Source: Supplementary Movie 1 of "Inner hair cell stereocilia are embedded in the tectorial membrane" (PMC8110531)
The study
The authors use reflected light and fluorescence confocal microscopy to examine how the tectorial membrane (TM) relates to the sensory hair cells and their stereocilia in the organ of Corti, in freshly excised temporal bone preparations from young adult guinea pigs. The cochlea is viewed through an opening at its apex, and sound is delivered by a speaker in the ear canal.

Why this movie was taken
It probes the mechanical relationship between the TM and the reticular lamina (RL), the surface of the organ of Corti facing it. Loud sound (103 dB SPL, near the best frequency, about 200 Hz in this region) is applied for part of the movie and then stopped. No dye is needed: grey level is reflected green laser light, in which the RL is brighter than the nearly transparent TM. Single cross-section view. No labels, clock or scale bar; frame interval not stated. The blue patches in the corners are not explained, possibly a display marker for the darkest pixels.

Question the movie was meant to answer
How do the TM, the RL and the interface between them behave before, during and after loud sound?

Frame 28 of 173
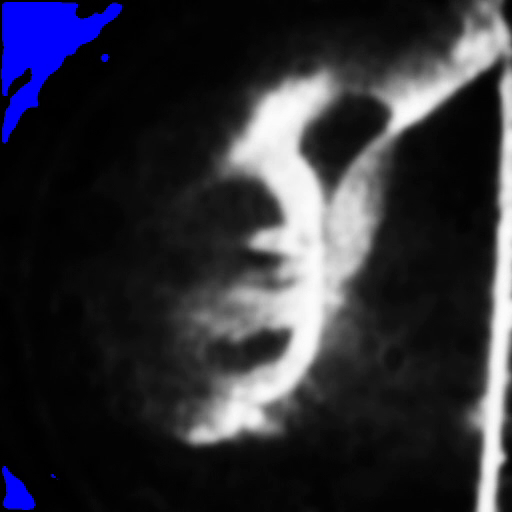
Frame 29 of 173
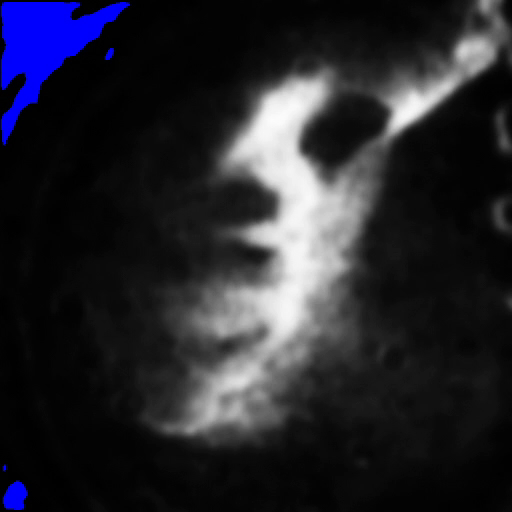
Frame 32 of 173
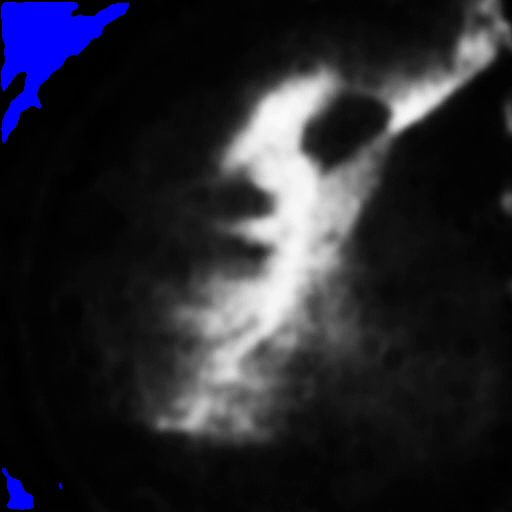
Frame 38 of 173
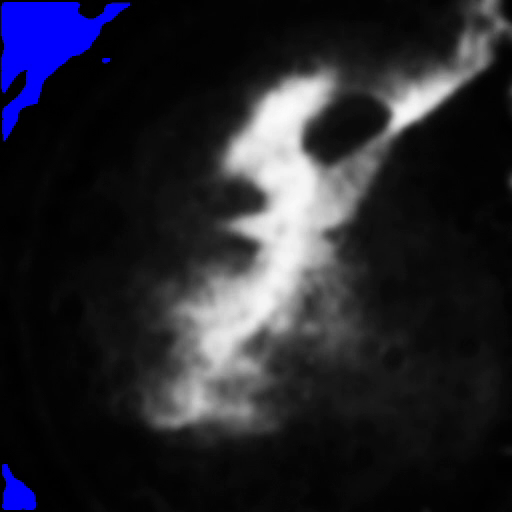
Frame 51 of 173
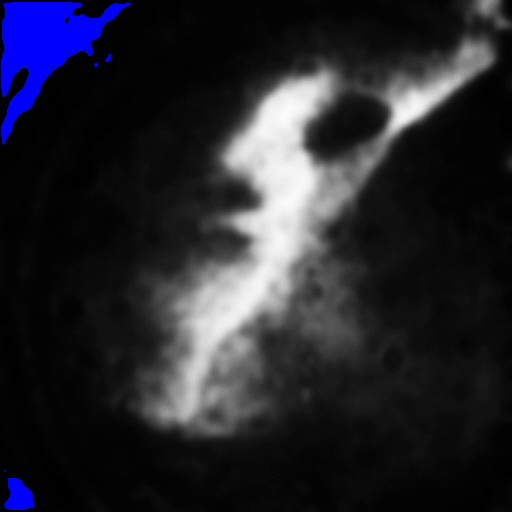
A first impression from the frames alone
Loud sound appears to close the seam beneath the inner TM; it reopens wider one frame after the image sharpens. At rest the inner sulcus tapers into a narrow funnel between the TM and RL. From frame 29 the funnel fills in, and the sulcus becomes a closed oval with TM resting on its outer corner. Frame 63 is sharp, so blur alone does not explain the closure, yet the inner seam is still almost absent there. By frame 64 a dark line has opened from the sulcus outward, although the RL has moved little. Closing then releasing suggests the gel was held or pressed onto the RL and then let go, rather than simply lagging in fluid. Inference: inner hair cell bundles, usually thought to be driven mainly by fluid, could be touched or statically deflected during such sound. The abrupt release also hints at a separate fast step before the slower relaxation.

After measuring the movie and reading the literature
Inner-ear gel stays on cells, then lifts off
In one guinea-pig ear, very loud sound pulled the gel sheet over the hearing cells along with the contracting organ and narrowed the fluid pocket beside it; within about two seconds of silence the gel sprang back ahead of the cells and a gap opened, which the authors already reported.

Whether loud sound presses the tectorial membrane (TM) onto the reticular lamina (RL) and inner hair cell bundles cannot be tested here: no bundle, force, potential, z-stack or timed sound-off is available, and my attempt to fit the gap width missed seams that are plainly visible in frames 65-67. What follows is one preparation and one sound episode.

A change in shape is seen. The inner sulcus, the dark fluid pocket, narrows to a funnel between TM and RL. Its mouth is shorter than any resting value in 34 of 34 sound frames, at two thresholds, and retreats progressively. Blur contributes: shaking a resting frame by 12 pixels reproduces the first sound frame, and shaking frame 64 gives 166 against 161 observed. But frame 63 is sharp and its mouth is still at 167 against 185-190 at rest. A taut, tethered TM drawn over the inner RL corner would do this; that cause is inferred. A change of optical section is not excluded, because the bright line at the right edge is missing from frame 29 until about 80-86.

The seam is harder to read. During sound the picture is smeared. Shaking frame 64 by 9-12 pixels nearly erases its inner seam along two of three directions, while a seam as wide as that of frame 67 would partly survive. So a wide gap during sound is unlikely, and a narrow one cannot be ruled out. At rest the seam beyond the funnel is weak as well.

Frame 63 lacks the inner seam and frame 64 shows it. The TM, however, makes its largest jump between 62 and 63 (18 of 38 pixels), then 6.4 and 3.4, while the RL returns much more slowly. Continuous opening through a visibility limit is the simplest reading, about 65%. Against it, the first step is larger than an exponential through later frames predicts, so a separate fast phase remains possible, though confounded by smear.

The core is already in the source paper: tight interface during sound in 37 of 37 preparations, faster TM relaxation, a brief gap that reseals. Fig. 1e shows the gap under the label Acoustic O.S., yet by eye it looks like a frame just after sound. Fig. 2 shows stereocilia embedded in the TM at rest, so contact at inner hair cells is the paper's own claim. The nearest other paper opened describes contraction with a TM-RL gap after furosemide, without this sequence. What remains unreported is the narrowing of the sulcus and one seamless sharp frame: a small detail, with no shown consequence for hair cells.

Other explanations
Mechanisms overlap, so figures do not sum to 100%.
1) Gel actively pressed onto RL and inner hair cell bundles, then released: ~12%. For: mouth short in sharp frame 63; gap fit 0 px there; possible fast first step. Against: no force or bundle readout; most TM recoil precedes the visible inner seam; at rest the seam beyond the funnel is weak too.
2) Firm TM-RL attachment, overstretched and then slipping (the authors' reading): ~30% as cause of the gap. For: TM follows RL, gap reseals. Against: attachments are not visible in this movie.
3) Blur only: ~5%. For: hides the seam in 29-62 and can explain the mouth in frame 29 (178 against 178-187 smeared at threshold 80). Against: frame 63 is sharp with mouth 167.
4) Shift of optical section: ~15% as sole cause. For: the bright line at the right (probably Reissner's membrane) vanishes at 29 and is back only from ~80-86 (edge grey 145 to 10-20), so the section or geometry changed and frame 63 lies inside that period; no z-stack. Against: smooth reversible trajectories of the same landmarks.

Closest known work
Nearest: PMC8110531 (source; opened), same movie: tight during sound, faster TM recoil, brief gap. Left over: sulcus narrowing and frame 63, one episode.
PMC12569810 (opened): guinea pig, sustained organ contraction and a TM-RL gap after furosemide; no sound-offset sequence.
PMC13375952 (opened): 104 dB for 10 min contracts the organ, recovery over 10-15 min; no seam closure in passages read.
PMC5792030 (opened): static outer hair cell length changes predicted to alter inner hair cell drive; no seam closure.
PMC10791912 (opened): overstimulation and transduction phase; no TM seam passages.

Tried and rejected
Gap-width fit per row: recovered synthetic gaps but missed obvious seams in frames 65-67, so not used to decide. My earlier rough gap of 5-7 px in frame 64 is withdrawn. Vibration fit: shift alone as good or better. Edge-width blur: unstable. First seam-length metric: returned row 155 almost always; replaced by connected sulcus, which leaks at thresholds 100-120 during sound, so only 60 and 80 are used. Frame-mixing of 63 not adopted. Movie 2 zigzag confirms strong vibration at the same nominal level but is no seam control. Searches 19-22, 26-28, 34 gave no closer paper.

